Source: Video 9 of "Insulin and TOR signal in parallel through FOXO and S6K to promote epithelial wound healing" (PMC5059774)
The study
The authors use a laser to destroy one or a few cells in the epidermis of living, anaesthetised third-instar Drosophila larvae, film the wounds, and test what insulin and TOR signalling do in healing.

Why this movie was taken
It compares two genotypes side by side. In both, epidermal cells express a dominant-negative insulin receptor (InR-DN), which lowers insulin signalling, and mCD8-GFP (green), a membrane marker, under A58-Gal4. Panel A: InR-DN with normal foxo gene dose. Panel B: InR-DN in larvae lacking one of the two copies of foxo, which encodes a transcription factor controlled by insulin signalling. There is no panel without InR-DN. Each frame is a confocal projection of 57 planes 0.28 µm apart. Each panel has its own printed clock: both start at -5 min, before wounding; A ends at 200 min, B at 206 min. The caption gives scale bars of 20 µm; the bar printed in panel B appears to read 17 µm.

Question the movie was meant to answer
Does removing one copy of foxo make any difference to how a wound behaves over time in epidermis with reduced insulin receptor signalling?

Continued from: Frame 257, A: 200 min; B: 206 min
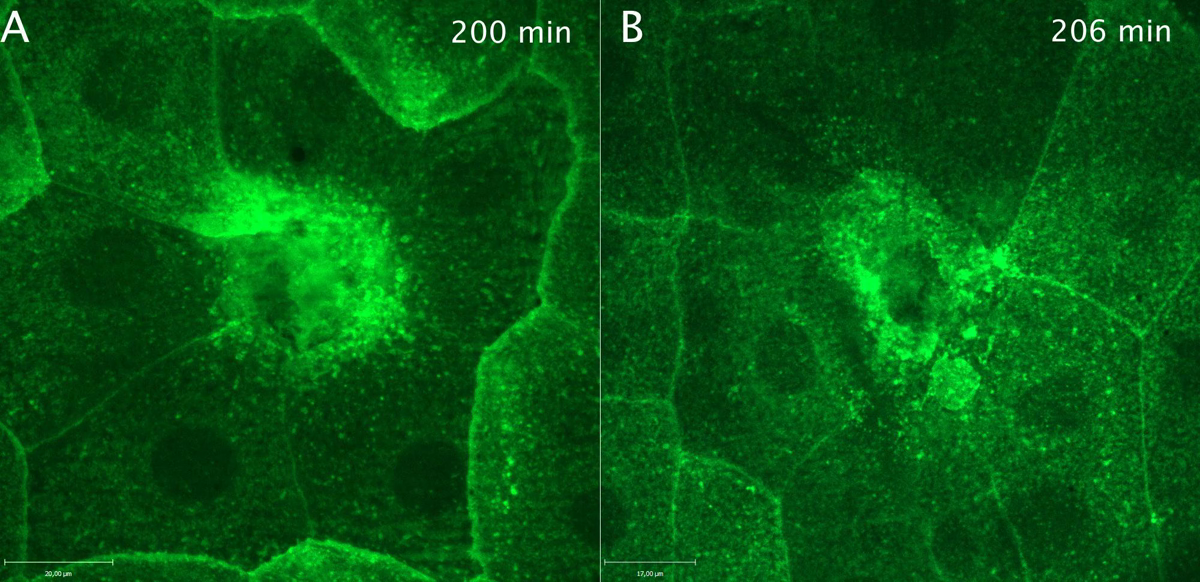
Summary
The larval epidermis is a single sheet of cells that do not divide, so neighbours must close a gap by moving and changing shape. Both low-insulin sheets were intact at -5 min. Laser damage ruptured one cell in each, leaving a central hole in its remnants by 5 min; the two dying cells covered similar areas (about 2,100 µm² in A, 2,200 µm² in B). By 30 min neighbours had moved inward behind a border rich in mCD8-GFP, which is probably under actomyosin tension, although myosin is unlabelled.

In A (normal foxo dose), the rim stayed continuous and thickened as it drew in. It reached the hole's edge at about 105 min. Dim sheets then spread across from about 135 min, covering half the hole by 140–145 min and nearly all by 165–185 min. In B (one foxo copy), the rim broke up at about 66–72 min, and mCD8-GFP filled most of the hole by 108–118 min. The holes' outlines stayed largely in place during filling, so neighbours probably crawled past inert remnants. Neither wound shows a new junction proving a seal.

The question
The movie answers this partly. The single-copy foxo wound behaved differently, but not from the start. By 30 min both wounds had lost about 13% of their enclosed area; from 30 to 60 min A lost just under a fifth and B about a quarter. At 85/87 min A kept a rounded rim while B's had broken up, and at 105/108 min B's hole was filling while A's was still open. A reached similar coverage about 45–55 minutes later. This fits excess Foxo slowing closure when insulin signalling is low, and Foxo is known to suppress assembly of the actomyosin cable (PMC6352908). However, this is one wound per genotype. B's central hole had less than half the area of A's, even though the dead cells were equally large, and debris obscures B's front. B's interior later dimmed but stayed as bright as intact epidermis, so reopening is unlikely. Without a normal-signalling panel, the extent of rescue is unknown.

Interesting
First, neighbours may fuse. In A, two borders radiating from the wound are clear at 85 min, fade by 160 min and are essentially lost by 200 min, while outer borders brighten. In B, from about 150 min the borders between the brightest cell and two dim neighbours disappear from the wound outward, while the brightest cell's border with another neighbour remains. That cell's excess brightness over this neighbour also falls, from nearly twofold to about 1.2-fold, but mostly before the borders fade, so bleaching or thinning probably contributes. I am moderately confident; syncytia are known around larval wounds (PMC6352908). Photoactivating cytoplasmic GFP in one neighbour, with a junction marker, would test mixing.

Second, closure may switch from rim contraction to crawling, as A's sheets cross a hole whose outline barely shrinks. In the same study's single-cell wound without InR-DN (another driver and marker), thin lobes already cross the dead cell by 20 min, whereas none is visible in A before about 125 min. Low insulin signalling may therefore delay crawling too, although A's granular remnants could hide early lobes. I am moderately confident of the switch and less so of the delay. Actin and myosin reporters, with side views, would test this.

Third, tension may reach beyond the wound edge. The outer borders of A's first-row cells brighten, thicken and move inward from about 85–105 min, by 6–8 µm in all by 200 min, and those on one side of B move 4–5 µm. Nuclei and the hole move far less, which argues against simple muscle contraction, but second-row cells could be advancing by themselves. My confidence is moderate. Laser cuts of these borders, with muscle imaged alongside, would separate the explanations.

